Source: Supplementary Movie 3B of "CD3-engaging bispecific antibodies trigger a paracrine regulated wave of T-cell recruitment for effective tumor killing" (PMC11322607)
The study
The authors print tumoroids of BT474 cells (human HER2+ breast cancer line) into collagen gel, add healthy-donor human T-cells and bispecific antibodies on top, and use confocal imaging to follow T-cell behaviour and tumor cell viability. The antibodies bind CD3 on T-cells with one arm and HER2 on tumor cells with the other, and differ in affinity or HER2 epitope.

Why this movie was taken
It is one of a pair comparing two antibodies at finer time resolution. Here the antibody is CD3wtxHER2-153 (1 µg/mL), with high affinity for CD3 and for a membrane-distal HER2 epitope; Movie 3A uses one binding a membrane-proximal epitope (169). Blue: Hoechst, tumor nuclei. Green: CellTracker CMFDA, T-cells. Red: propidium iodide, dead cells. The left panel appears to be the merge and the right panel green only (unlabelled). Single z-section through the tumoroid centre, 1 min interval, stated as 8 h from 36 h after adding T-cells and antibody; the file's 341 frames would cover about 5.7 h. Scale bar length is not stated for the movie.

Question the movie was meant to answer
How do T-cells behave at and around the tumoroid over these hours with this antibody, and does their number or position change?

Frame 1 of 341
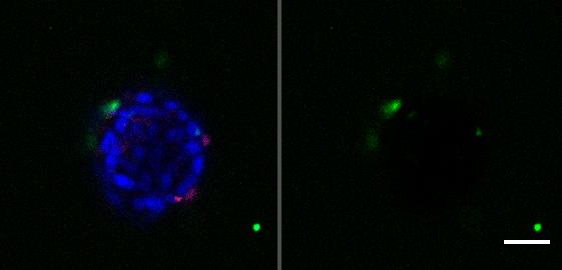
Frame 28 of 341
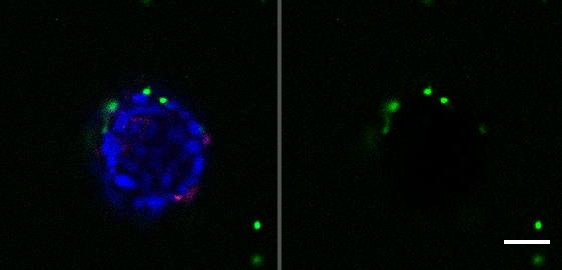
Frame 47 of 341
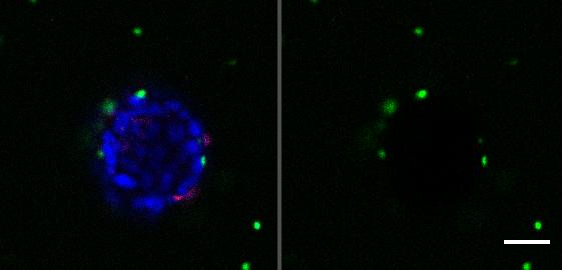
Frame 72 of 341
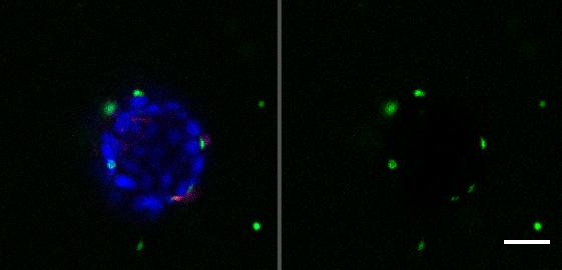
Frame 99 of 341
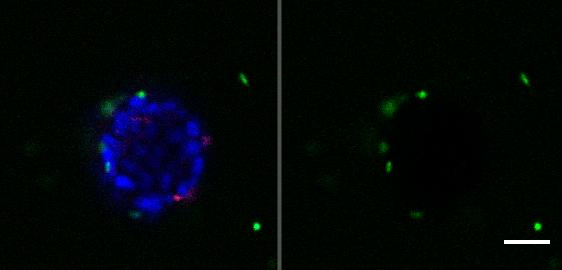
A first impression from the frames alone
High-affinity CD3 engager leaves T-cells in a scanning state without swarming or visible killing. Seen: T-cells reach the rim, crawl along it at roughly a cell diameter per minute, reverse and leave. Rim numbers fluctuate without lasting gain, and no clear whole-cell propidium iodide-positive death appears. Established: productive CD3 engagement normally gives arrest, and chemokines can recruit more T-cells. Inference: access and high CD3 affinity are not sufficient here, so the limiting step appears to be conversion of contact into arrest, consistent with poor synapse geometry at a membrane-distal epitope. Alternatives are low T-cell dose, donor dysfunction, or CD3 occupied by antibody without crosslinking.

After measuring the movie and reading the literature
Distal-epitope antibody: T-cells touch but rarely stop
With an antibody that grips the outer tip of HER2, 46 of 48 followed contact tracks on one tumour ball kept moving at normal walking speed, with no crowd and no new wave of death; the paper already reports the missing recruitment and killing, and the comparison movie began with about five times more T-cells in contact.

Untested first: no movie here lacks antibody or HER2, none reports calcium or synapses, and only one tumoroid per antibody was filmed by the minute. Cause cannot be read from these pixels.

The claim is that with the distal-epitope antibody 153 T-cells scan the tumoroid, leave, and neither swarm nor kill. Most of the description holds. About four T-cells touch the tumoroid in the imaged plane at start and end, almost none go deep, and dead-cell spots stay in fixed places with a small growth in area. Of 48 contact tracks, 46 are mobile and move at the speed of cells in the gel (ratio 1.05, 0.86-1.25).

Two parts do not hold. 'Leave' is mostly unseen: 1 of 46 mobile tracks was followed outward, because cells slip out of a single plane. And arrest does occur: one cell lands within eight frames and stays to frame 341, wriggling, then rounding near frame 155, with no visible death beneath it. It may be engaged or dying; a similar still sphere lies in the gel.

With antibody 169, contact speed is 0.57 of free speed, and 49 of 174 tracks exceed 30 min against 2 of 48. This fits a missing stop step. But 3A starts with five times as many contact cells. For tracks without neighbours the ratios are 0.99 (n=32) and 0.51 (n=21); under tighter rim definitions the second interval reaches 1, and dwell does not differ (p=0.43). Epitope and density are not separated per cell.

For recruitment and killing, the epitope account is stronger. In Movie 2 the 153 tumour gains no T-cells over two days, Fig 4 shows no killing at any dose, and Fig 2 shows 153 binds the tumoroid well. Synapse geometry remains an inference; 153 recruits T-cells in 2D, though about half as many as 169.

Little is new. The paper states that 153 contacts cause no further recruitment or invasion and plots hourly motion. Distal epitopes making poor synapses is known for FcRH5, and lack of swarming at non-cognate tumouroids is known. What remains is a small lead: contact slowing with 169 but not 153 at minute scale. It needs density-matched 3D tracking in replicates, with no-antibody and HER2-knockout controls.

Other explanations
1) Density or stage: the 169 tumoroid already had a cluster at frame 1, and crowding slows and retains cells. For: about five times more contact cells; 36 of 44 mobile 169 tracks over 30 min have two or more neighbours; weak difference when matched. Against: isolated 169 ratio 0.51; in Movie 2 the 153 tumour gains no T-cells for over two days although outside cells reach 82, above the 73 around the 169 tumour at time 0. About 35-40% as the main cause of the per-cell difference, about 10% for the absent killing.
2) Donor dysfunction. For: nothing. Against: 169 and Herceptin kill in 4-5 experiments (Fig 4). The donor of this movie is not stated in the passages read. Under 5%.
3) Lower potency, or CD3 occupied without crosslinking. For: the paper says EC50s differ in 2D; 153 recruits about 1.7 x 10^4 cells against 3.1 x 10^4 with 169 (read from Fig 7H). Against: 153 recruitment in 2D is still highly significant and its tumoroid binding is strong. About 25% as a contributor; not exclusive of the geometry account.
4) Single-plane loss. For: equal track lengths on and off the tumoroid (about 8 frames). Against: long tracks are seen in the same kind of plane in 3A. It defeats 'leave' and absolute dwell, not the speed ratio.
5) Linking errors in crowded 3A. For: crowding. Against: direction is the same in all six settings and in isolated tracks, though those are few.

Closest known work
Nearest: PMC11322607 (source, opened): same movie, same conclusion on recruitment, invasion, killing and epitope. Left as new: contact/free speed at 1-min resolution, one tumoroid per arm.
PMC5357723 (opened, passages): FcRH5/CD3; proximal epitope needed for synapse, CD45 exclusion and killing. Same principle; other antigen, no 3D motility in the passages read.
PMC7669268 (opened, passages): T-cells swarm to cognate, not non-cognate, tumouroids in collagen via CCL3/CCL4. Same no-swarm pattern; TCR antigen, not bispecific epitope.
PMC12146755 (opened, passages): CD3xHER2 engagers tested on lines including BT474; close contact and flexibility set potency while adhesion is equal. Varies engager size at one proximal epitope; no match for motility or arrest.
PMC8771540, PMC11087266 (opened, word search for speed/motility/velocity/dwell): no matches.
PMC7838078 (not opened, search opening only): EGFR/CD3, degree of T-cell-tumour contact correlates with efficacy.

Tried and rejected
Absolute dwell as proof of detachment: on- and off-tumour lengths are equal in one plane. Counting arrivals and departures: 0 in, 1 out with 153. Sparser upper half of 3A as density control: 1.3-3.8 px/min depending on settings. Neighbour-matched dwell: no difference, p=0.43. Neighbour-matched speed ratio: supports slowing with 169 at the wide rim, interval reaches 1 at tighter rims. Total contact rising in 3A: rejected, flat; only deep cells rise. Long tracks as a mark of contact: 4 of 45 free mobile tracks with 153 exceed 30 min but 0 of 46 contact tracks do; 15 of 110 free tracks do with 169, so long tracks are not specific to contact. Full indifference to the tumour with 153: not supported, rim density is about 4 times that of the gel without fixed objects, though the wide mask or a physical boundary may add to it.

